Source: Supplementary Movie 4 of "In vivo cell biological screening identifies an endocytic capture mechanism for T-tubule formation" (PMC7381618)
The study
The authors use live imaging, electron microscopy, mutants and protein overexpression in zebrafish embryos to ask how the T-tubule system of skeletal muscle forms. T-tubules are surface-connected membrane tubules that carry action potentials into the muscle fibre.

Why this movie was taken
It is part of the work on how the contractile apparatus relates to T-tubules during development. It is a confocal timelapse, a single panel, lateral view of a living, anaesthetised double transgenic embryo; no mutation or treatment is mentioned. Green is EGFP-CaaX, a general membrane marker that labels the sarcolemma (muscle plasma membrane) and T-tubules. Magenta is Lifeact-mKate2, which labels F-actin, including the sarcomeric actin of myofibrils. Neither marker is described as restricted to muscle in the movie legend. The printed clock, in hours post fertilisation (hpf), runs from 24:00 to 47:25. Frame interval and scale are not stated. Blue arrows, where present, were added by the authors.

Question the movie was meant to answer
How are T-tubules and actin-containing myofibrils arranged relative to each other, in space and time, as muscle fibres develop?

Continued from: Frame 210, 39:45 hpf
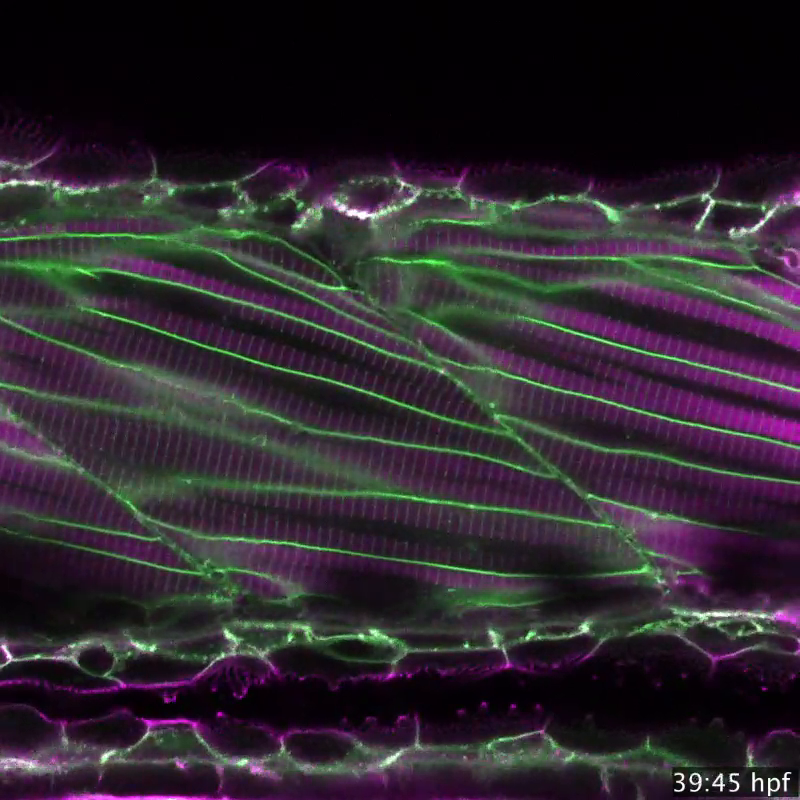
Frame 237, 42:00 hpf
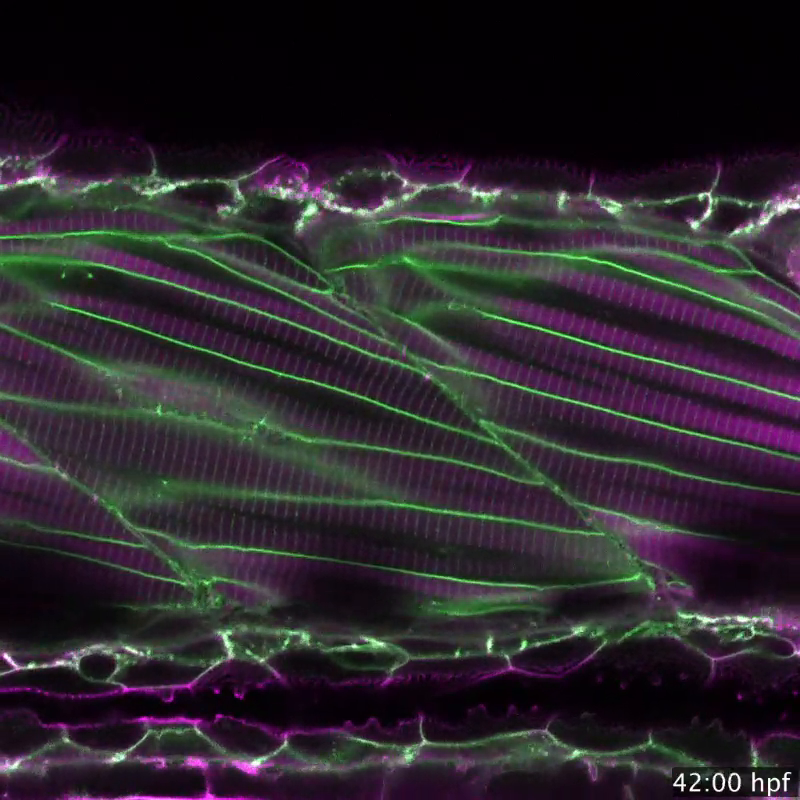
The fibres keep their myofibrils and tubules in register while a stretch of fibre boundary midway up the central segment is remodelled again. The small membrane ring beside it at 39:45 gives way to scattered beads from about 40:10, then to a cluster of short, irregular projections by 42:00. A hazy patch with some Lifeact signal and no clear tubule lines lies just anterior. A motile cell or axon process wedged between fibres would explain this, though an obliquely cut membrane fold could too. The projections lack sarcomere spacing, so they are unlikely to be nascent T-tubules.

In the ventral fibre near the posterior myoseptum, the dark core gives way to Lifeact and fine EGFP-CaaX lines, gradually from about 40:30 and together. That fits joint infilling, but the membrane haze there suggests the section now grazes the fibre surface. The posterior fibre's lengthwise gaps persist between Lifeact-rich strands, so infilling there is very slow, still with no tubules running ahead of actin.

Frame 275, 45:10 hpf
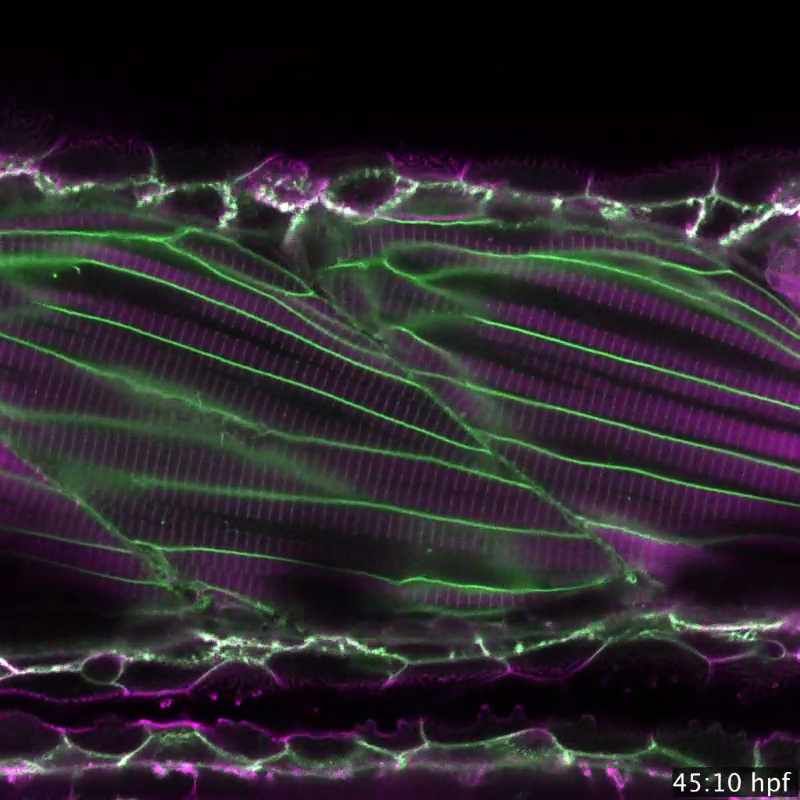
The fibres keep tubules and myofibrils in register while the disturbed boundary midway along the central segment settles again. Its irregular membrane projections spread and branch until about 43:35, then shrink over the next half hour, leaving a mostly continuous, slightly ragged sarcolemma by 45:10 with a few short threads just ventral to it. The neighbouring hazy Lifeact patch fades too. Extension and then withdrawal without damage to nearby myofibrils fits a transient cell or axon process between fibres, although a fold leaving the section could look similar. No projection becomes a tubule in the sarcomere-spaced array. In the fibre above, another short thread projects from the sarcolemma toward the actin-poor core from about 43:05, again without joining that array.

The joint infilling I suggested in the ventral fibre now looks wrong: from about 43:05 a dark core reappears near the posterior myoseptum, losing actin and tubule lines together, so the earlier section probably grazed its myofibril-rich surface. Fibre-end outlines also become clearer near the dorsal myoseptum, supporting a focal shift. Even so, tubule arrays are not seen without actin in these cores, so the spatial coupling holds, but not its order.

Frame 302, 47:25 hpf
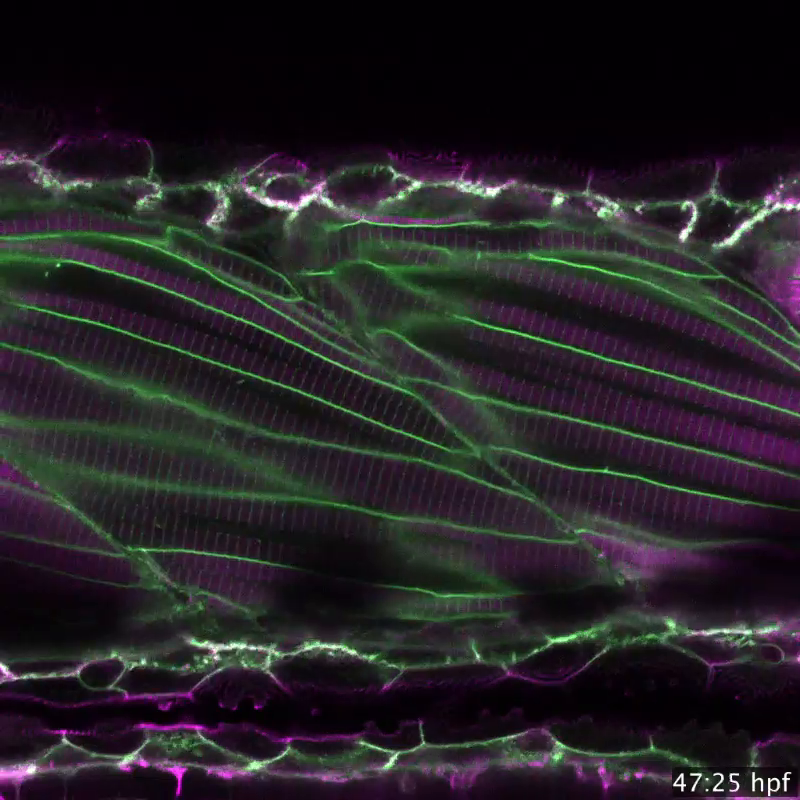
The fibres end this recording still pairing tubules with myofibrils: fine EGFP-CaaX lines cross the Lifeact-rich zones at a constant, sarcomere-like spacing, and fade where actin fades. The broad ventral fibre remains crossed by both, while the posterior fibres keep dark lengthwise gaps between their strands, so filling is uneven and incomplete at 47:25, and no tubule array enters a gap ahead of actin. The boundary midway along the central segment is now smoother, though one or two short membrane threads persist just ventral to it to the end. This favours a transient process or fold over lasting injury.

In the most ventral fibres, two dark patches spread, one beside the posterior myoseptum and one midway along the segment. The second interrupts the sarcolemma by 47:25. Losing membrane and actin together, with an intact tubule pattern between the patches, points to shading by overlying pigment cells, not fibre breakdown.

Overall, this movie supports close spatial coupling of tubules to myofibrils. Guidance along Z-lines is plausible, but because both were present in many fibres at the start, and both markers fill a core within the same hours, their order remains unproven here.

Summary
Skeletal muscle fibres contract when surface action potentials travel down T-tubules to sarcomeres throughout the cell. At 24:00 hpf, the fibres already held Lifeact-rich myofibril bands beneath the sarcolemma, and in many of them EGFP-CaaX lines ran inward at a regular spacing. Most cores lacked both. The membrane lines became much clearer until about 29:00–31:00 hpf and then kept nearly the same spacing to 47:25 hpf. The clearest infilling is in a broad ventral fibre of the central segment: its posterior core gained actin and tubules together from about 28:00 hpf, and its anterior core closed between about 33:00 and 37:40 hpf and stayed closed. Drift in depth makes single events insecure; apparent filling of the next ventral fibre reversed at about 43:05 hpf. Lengthwise gaps remained in posterior fibres, so filling was uneven and incomplete. One fibre boundary became ragged and settled repeatedly (24:00–25:20, 30:00–36:05 and 40:10–45:10 hpf) beside intact tubule arrays. Patchy signal losses in ventral fibres affected both markers and probably reflect overlying pigment cells.

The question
The movie answers this partly. In space, the answer is clear: regularly spaced tubules run across the myofibrils and fade where actin ends, most strikingly in the arrowed fibre, where they cross thin actin strands but not the slits between them (35:25 hpf). Sarcomeres are less directly shown. Lifeact appears as nearly continuous bands, and its faint cross-lines cannot be separated from the membrane lines in this compressed movie, so alignment to Z-lines is inferred from electron microscopy of early zebrafish muscle [PMC3904128]. In time, tubules and myofibrils share the periphery at 24:00 hpf and later fill cores within the same hours, with no tubule array seen entering an actin-poor core first. Some ventral actin bands show few lines at 24:00 hpf and clear ones by about 29:00 hpf, a hint that myofibrils come first. That fits tubules growing inward along myofibrils, but also a common cue. Both were present at the start and individual tubules could not be followed, so order and dependence remain unproven.

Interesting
First, lengthwise membrane rods lie in actin-poor cores (from about 31:25 hpf; a curved one from about 34:05 to 36:15 hpf). Similar rods appear in fibre cores in another EGFP-CaaX recording from this study. They could be endocytic tubules or T-tubule precursors. I am confident they exist, but not of their identity. Extracellular dye, endosomal markers and fast volumetric imaging would test whether they connect to the surface or the transverse array.

Second, the ragged boundary could be a motor axon or migrating cell passing between fibres, membrane folding, or a membrane cut tangentially. I am fairly confident it is reversible, but the cause is a guess. Mosaic muscle-only membrane labelling with a neuronal or immune-cell reporter would distinguish these.

Third, the muscle appears to deepen dorsoventrally by about a fifth, while segment length grows by only about a tenth and tubule spacing by a few per cent. Fibre thickening could set how far tubules must reach. Confidence is moderate, because the section drifts. Volume measurements of single labelled fibres, alongside tubule depth, would test it.

